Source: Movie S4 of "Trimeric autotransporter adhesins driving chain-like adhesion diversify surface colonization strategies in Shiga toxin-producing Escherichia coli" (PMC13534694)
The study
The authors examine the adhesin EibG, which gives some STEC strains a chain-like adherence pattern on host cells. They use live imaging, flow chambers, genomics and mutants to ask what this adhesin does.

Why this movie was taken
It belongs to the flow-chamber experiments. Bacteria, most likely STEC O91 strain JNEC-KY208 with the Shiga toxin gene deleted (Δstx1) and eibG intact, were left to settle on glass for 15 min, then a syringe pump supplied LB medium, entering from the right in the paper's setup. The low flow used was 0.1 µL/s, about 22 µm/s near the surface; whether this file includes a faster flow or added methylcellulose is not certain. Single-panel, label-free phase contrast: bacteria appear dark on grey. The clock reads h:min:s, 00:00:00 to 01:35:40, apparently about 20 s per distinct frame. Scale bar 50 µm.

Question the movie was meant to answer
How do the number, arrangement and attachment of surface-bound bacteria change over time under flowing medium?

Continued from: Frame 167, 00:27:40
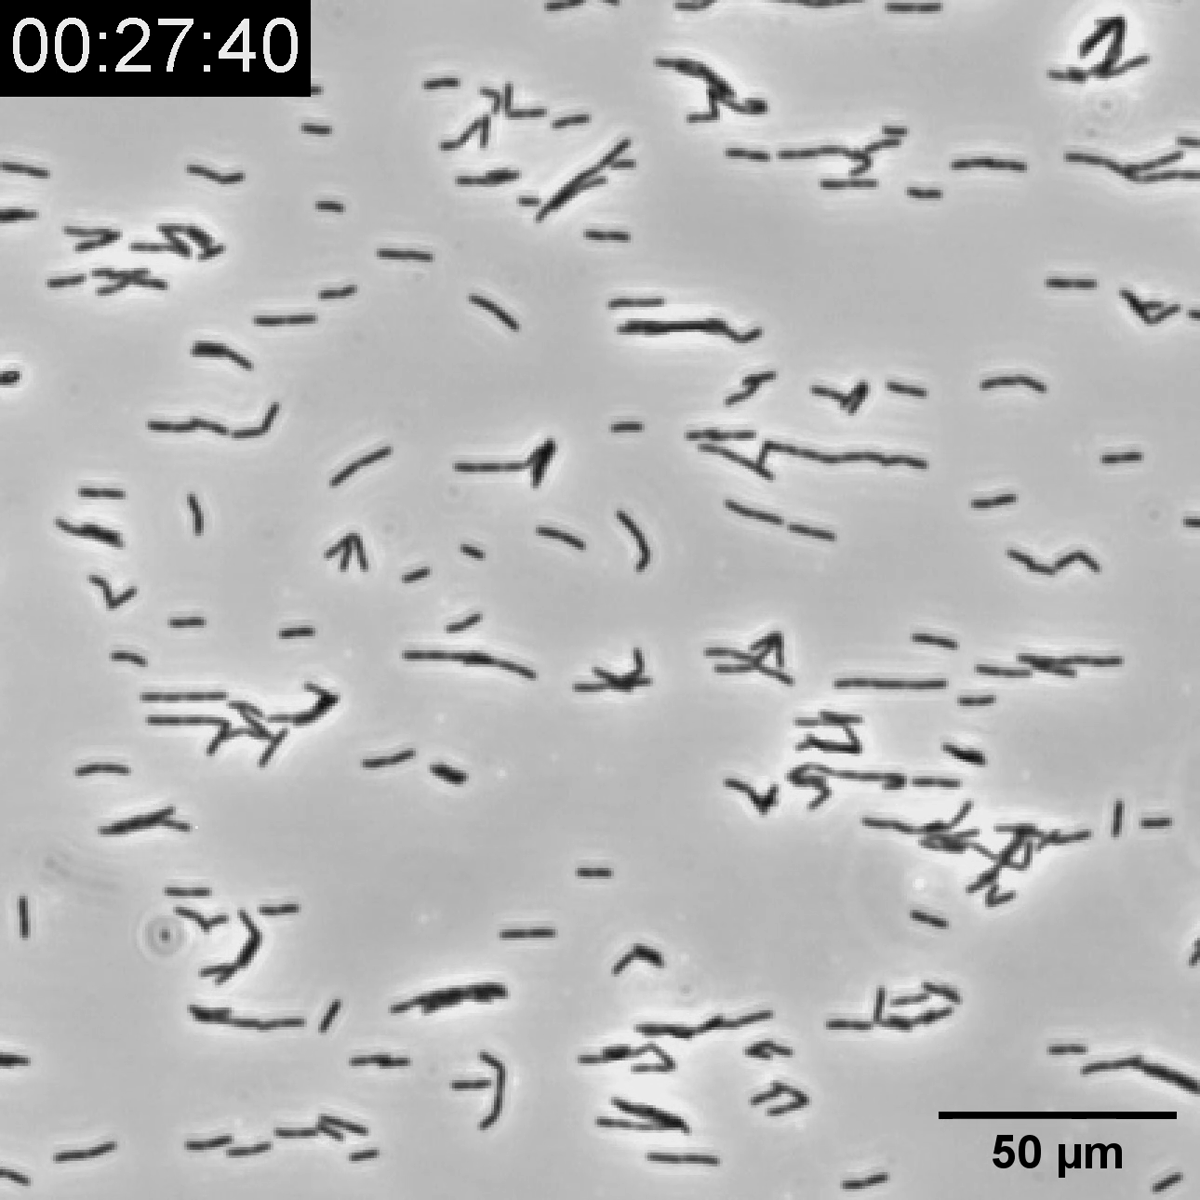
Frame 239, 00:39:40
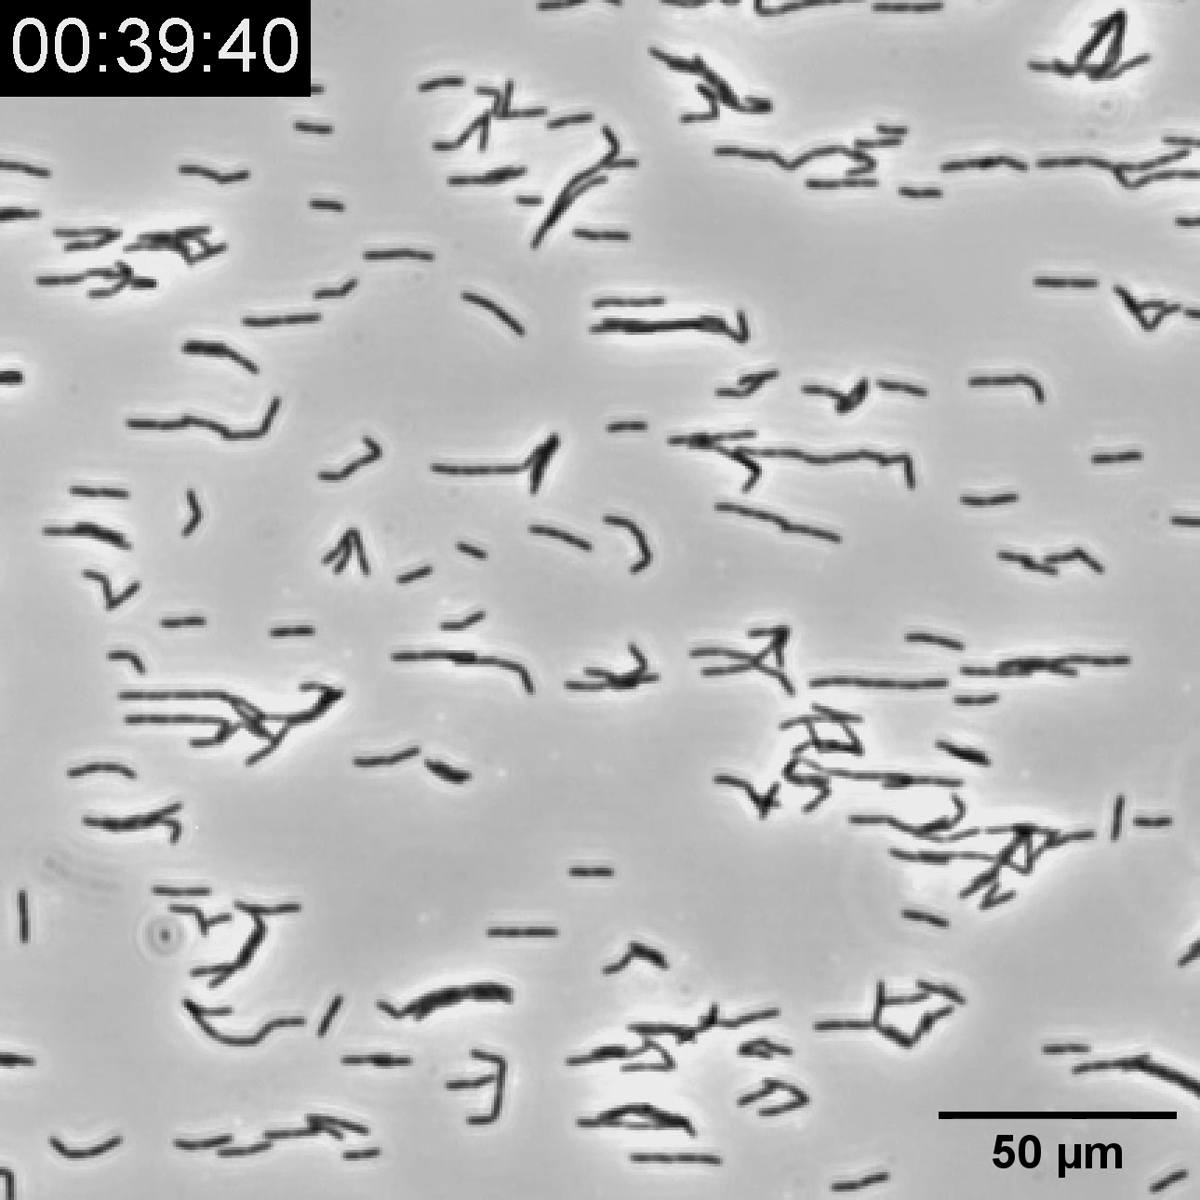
The bacteria keep growing at an undiminished pace, and their chains now buckle more often. One straight chain lengthens from about 23 to 28 µm, giving a doubling time near 40 minutes, with nearly all the gain at its downstream end. Clear losses remain absent, so attachment keeps up with growth.

What is new is that upstream ends fold in several chains. The end of one long chain kinks by about 33:40, then turns gradually until it lies almost across the flow. This qualifies my earlier view that upstream ends grip firmly. Drag probably pulls a downstream-growing end straight but compresses an end pointing into the flow, favouring buckling there; blockage at the other end could add to this. Elsewhere, crosswise chains bow with both ends swept downstream, suggesting firmer hold near the middle.

Several aligned neighbours have also grown across the gaps between them and now look like single chains, so chain length increasingly overstates shared descent. Whether EibG bonds these meeting poles remains unknown.

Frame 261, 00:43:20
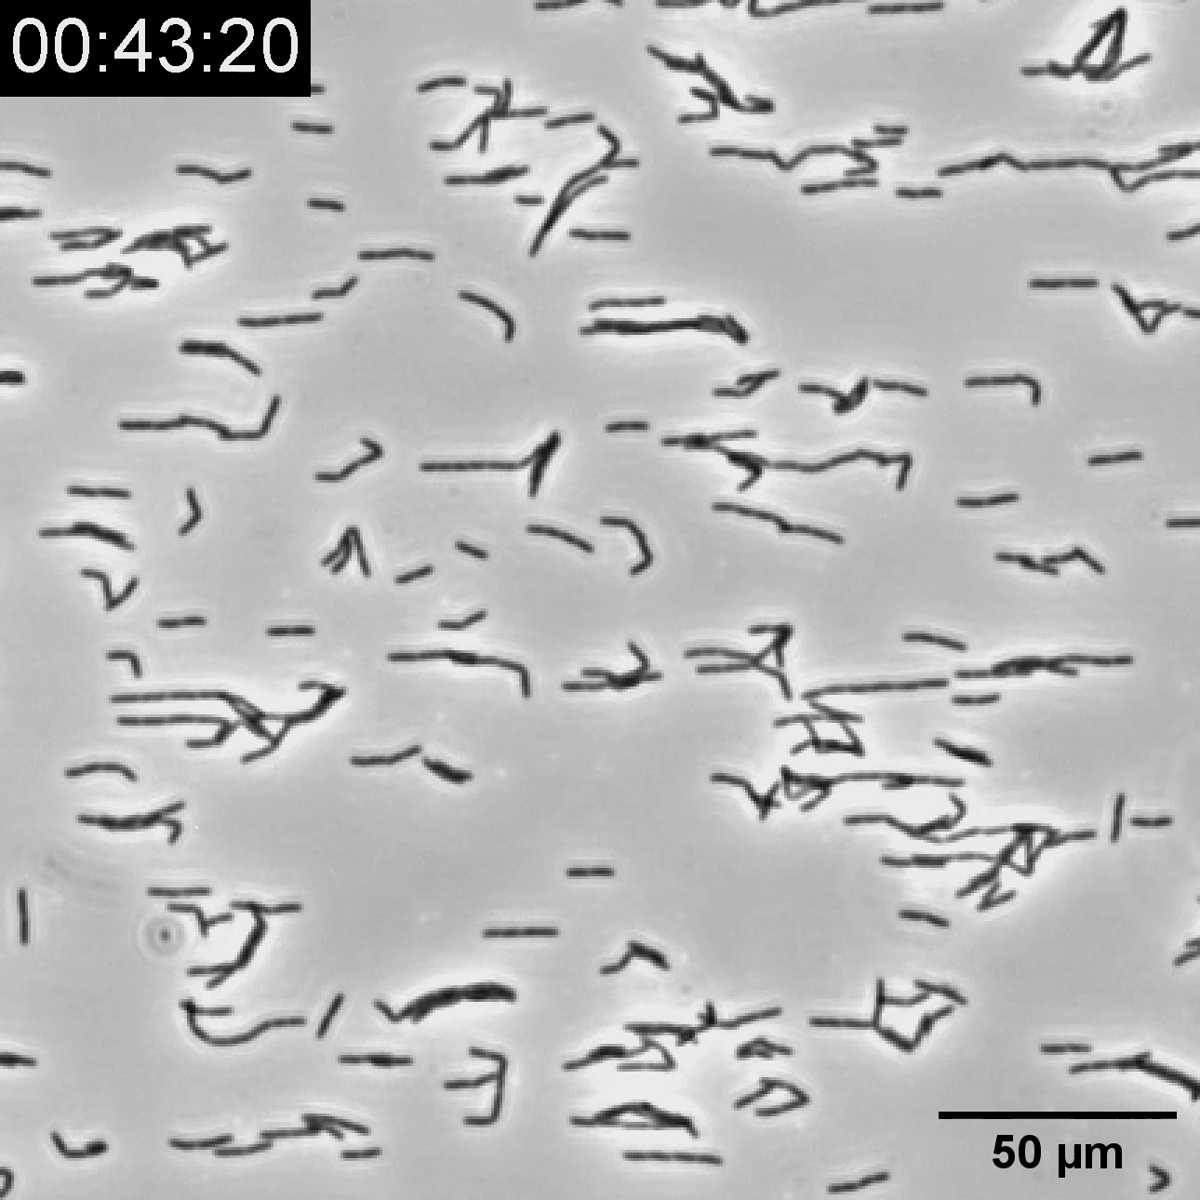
The bacteria keep growing at the earlier pace, and many chains are now folding at their upstream ends. Straight chains gain roughly 5–10% in under four minutes, mainly at the downstream end, consistent with doubling in about 40 minutes. I see no clear losses.

The upstream folding supports the idea that drag compresses ends pointing into the flow. One gently curved chain bends its upstream end across the flow, mostly after 41:30. Another chain's raised upstream hook collapses against its own body, and a U-shaped chain folds its upstream arm inward. Folded cells probably gain new contacts with their own chain, turning lines into compact bundles; whether EibG bonds them side to side is not shown.

Obstacles matter too. A roughly 28 µm chain grows toward a cluster, then tilts in the last 40 seconds as its downstream end meets the cluster. The whole chain turns without folding, so its links are stiff enough for it to pivot and its grip allows some sliding.

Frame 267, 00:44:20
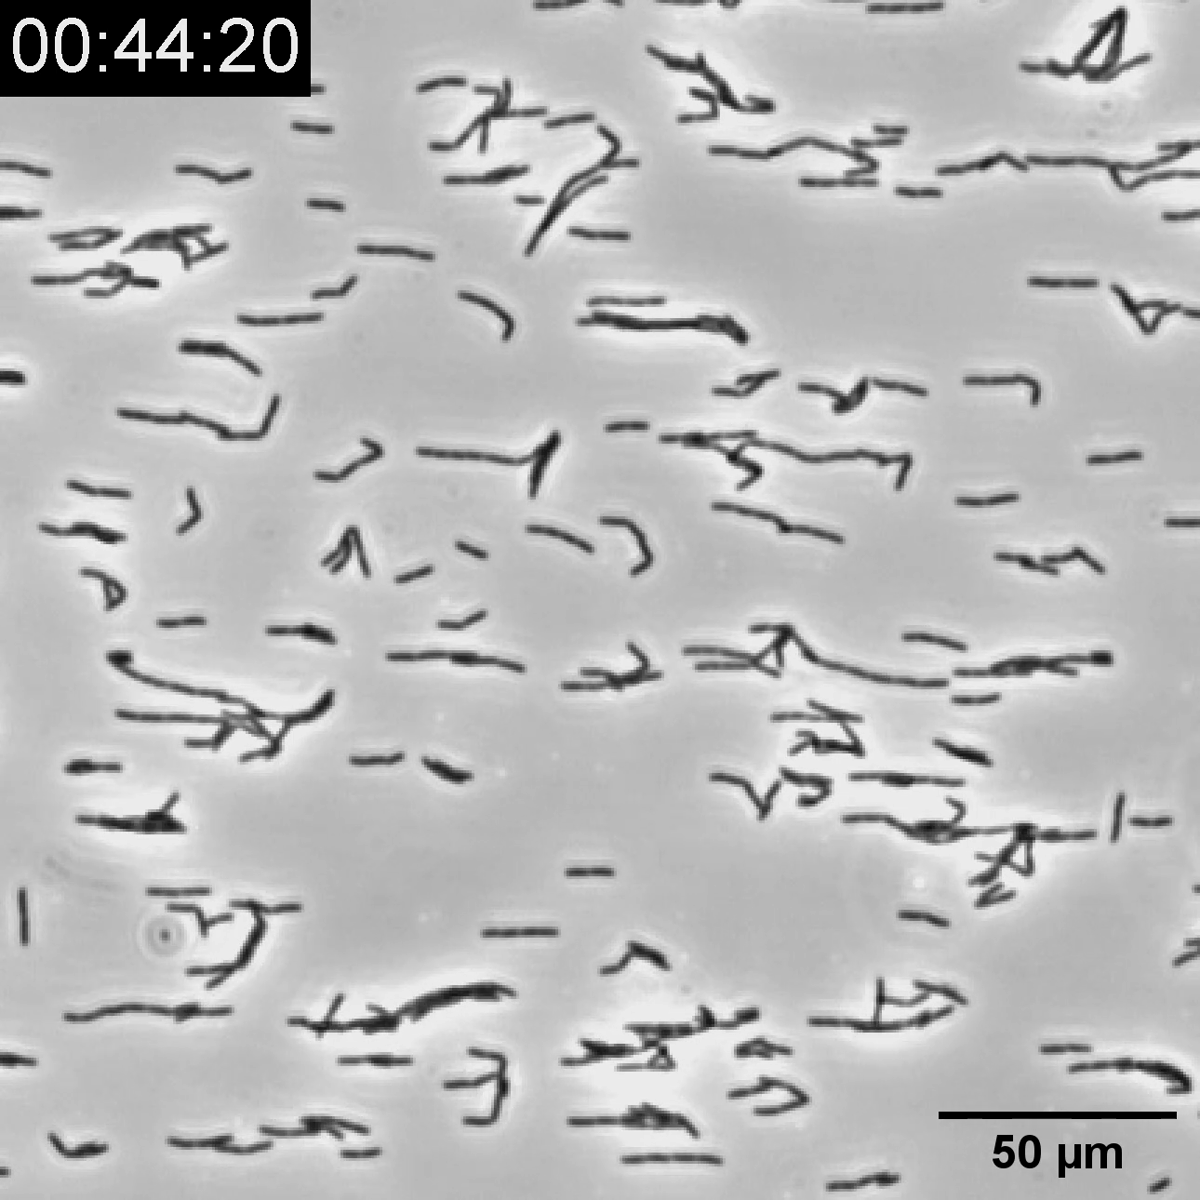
Something large drifts over the lower half of the layer and disturbs many bacteria at once. Chains begin to swing at 43:30; the body is over the upstream side at 43:40, well downstream at 43:50 and gone by 44:00, so it travels in the assumed flow direction. It is probably a dislodged bacterial clump, though a bubble is possible.

Several chains act as weathervanes: their downstream ends swing one way as it approaches, reverse by 44:00, and mostly realign by 44:20. In one ten-second step nearly half of the free chains shift their downstream tips, yet none shifts its upstream end. Flow diverted around the body probably turns them. They are therefore anchored near the upstream end, with long downstream stretches able to move; my earlier idea that several cells per chain grip the glass was too general.

Other changes last longer. A chain swings into a neighbouring cluster and stays there, another's tip joins a small hooked group, and a short chain catches a fragment, suggesting sticky contacts. A curved chain is swept out straight downstream, and one long chain appears to break and lose cells. Most bacteria nevertheless keep their hold. Whether EibG provides these bonds is untested.

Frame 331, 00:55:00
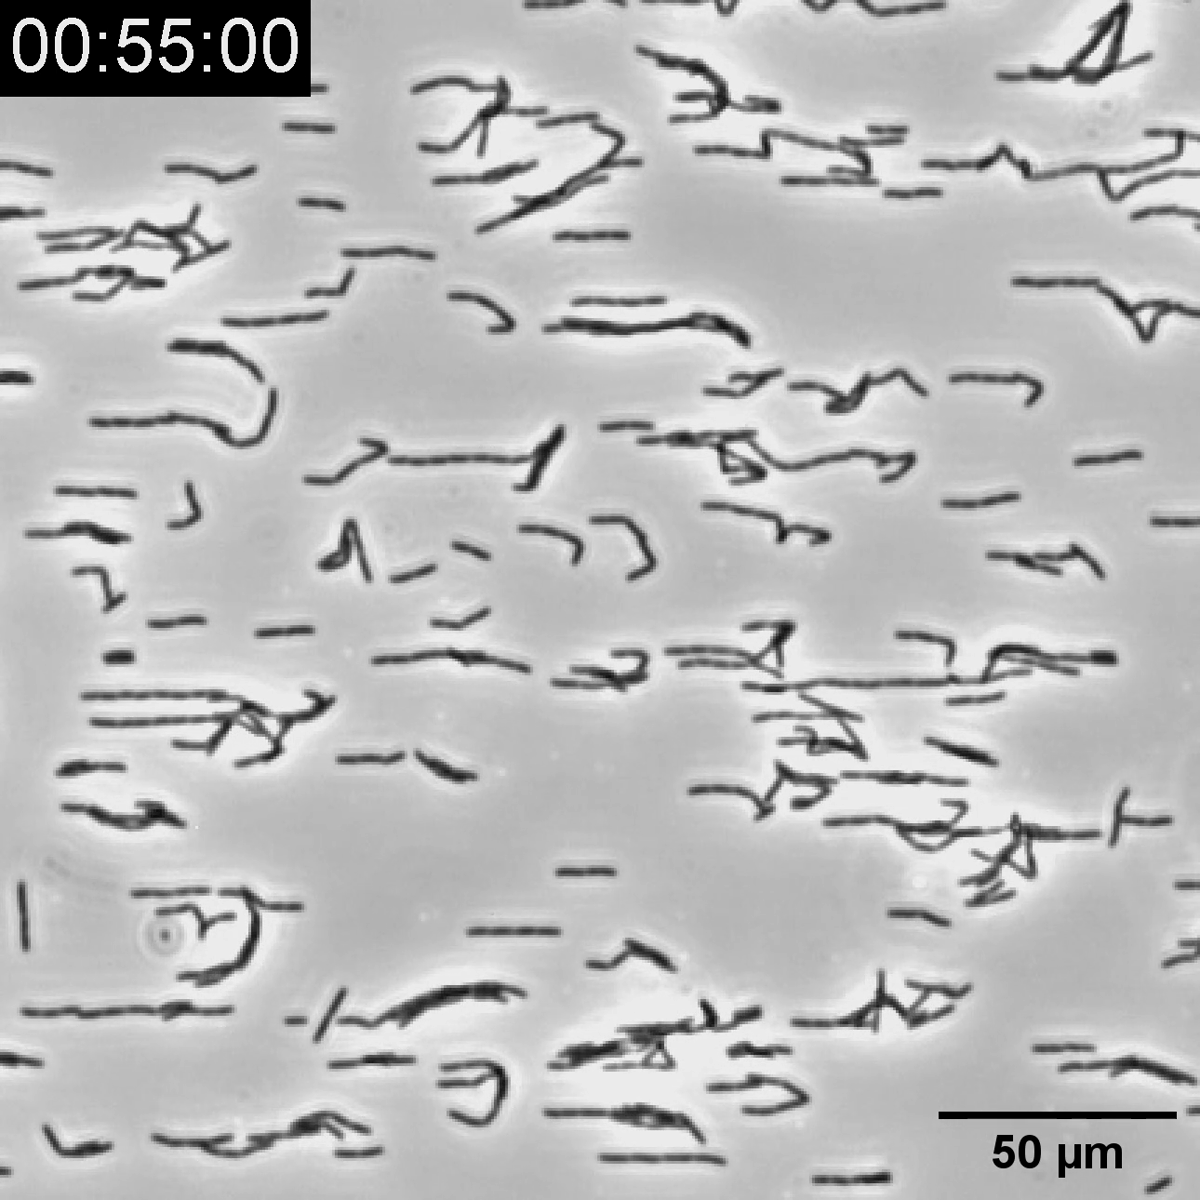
The bacteria return to slow growth after the disturbance, and some contacts between chains prove reversible. By 46:10, two chains whose downstream tips touched neighbouring clusters have let go and straightened along the flow, each still held near its upstream part. Contacts like those I took as sticky can therefore fail, probably as drag pulls on the chain, while its hold elsewhere and the links between its cells survive.

Growth is undiminished: straight chains gain about 20–28% in under 11 minutes, mainly downstream, implying a doubling time of roughly 30–40 minutes. At least four chains also newly kink or fold at their upstream ends, strengthening the idea that drag and growth compress that end. Elsewhere, one chain grows downstream until it meets a hooked neighbour.

Losses are few: a crossed chain appears to lose its downstream segment early, and a small bundle sheds cells. Attachment still outlasts the disturbance, but EibG's part in it remains untested.

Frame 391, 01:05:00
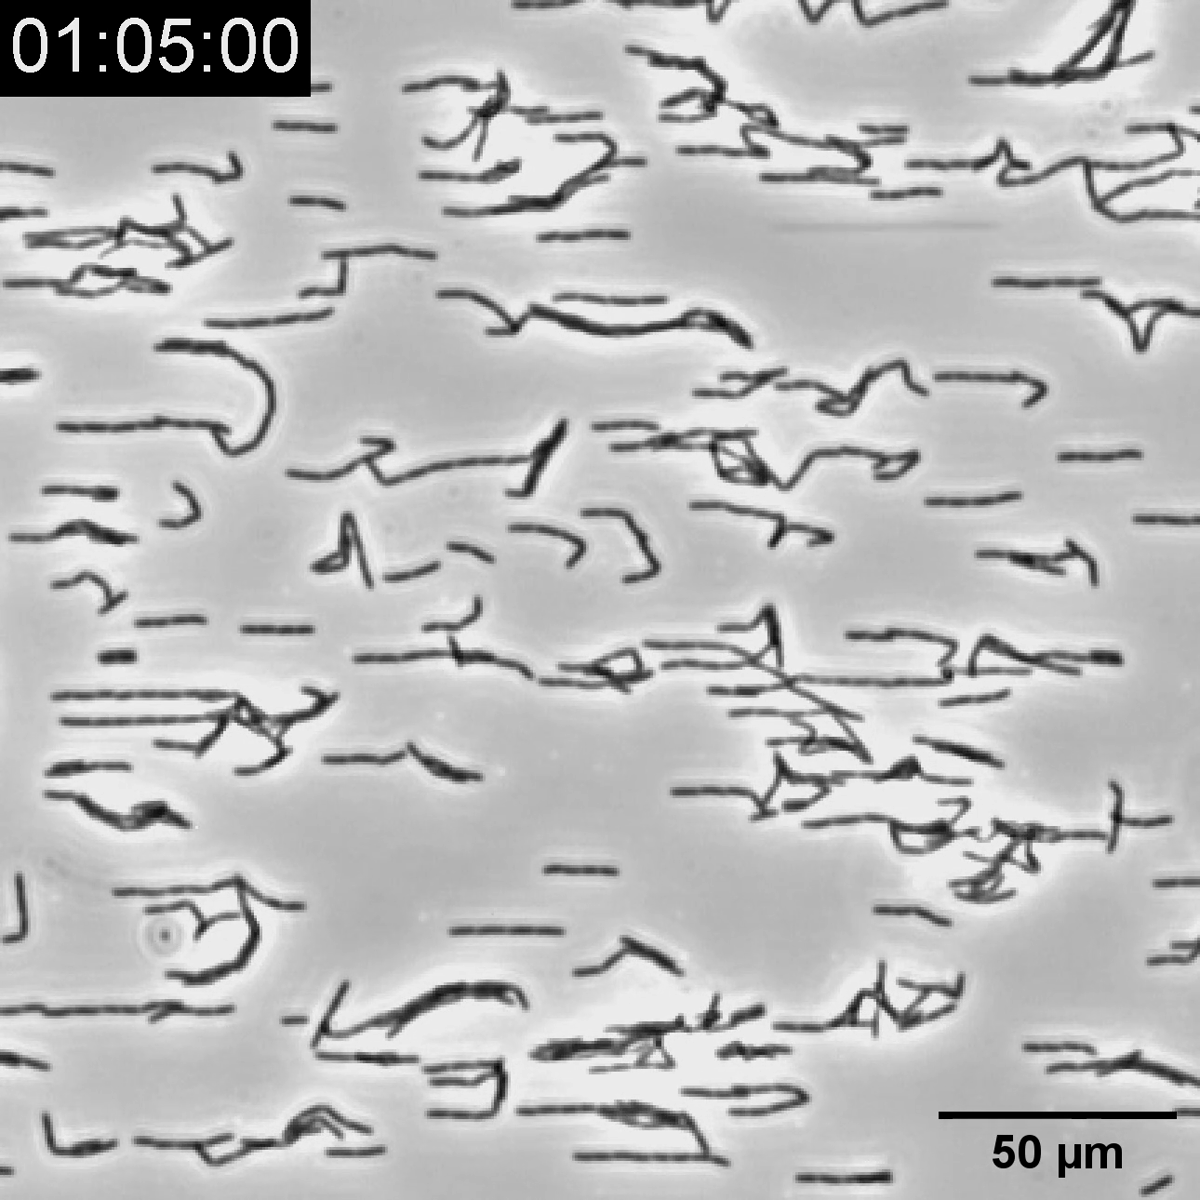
The bacteria keep doubling roughly every 35–40 minutes (isolated straight chains gain 19–23%), and growth is now knitting separate chains into a connected layer. Chains extending downstream run into hooked or crosswise neighbours in several places, and gaps between groups close.

Blocked chains now buckle away from their upstream ends too. One straight chain whose downstream end abuts a hooked group suddenly pushes up a hump mid-length between 58:20 and 01:00:00 and keeps it. Another folds its downstream tip into a V against its neighbour. Growth between fixed points probably compresses these chains until a cell junction gives.

Where ends are free, drag wins: an oblique chain swings into line with the flow, and a crosswise one bends its end downstream. One hooked chain gains about 8 µm at its downstream end in a single ten-second step by 55:20, while its hook stays unchanged. That is far too fast for growth, so it most likely caught a drifting segment, perhaps partly shed by the thick arch just upstream, which thins slightly at the same moment. Cells can thus move between groups as well as grow in place.

I see no clear losses from the layer. Contact now links many groups, but whether EibG bonds them is still untested.

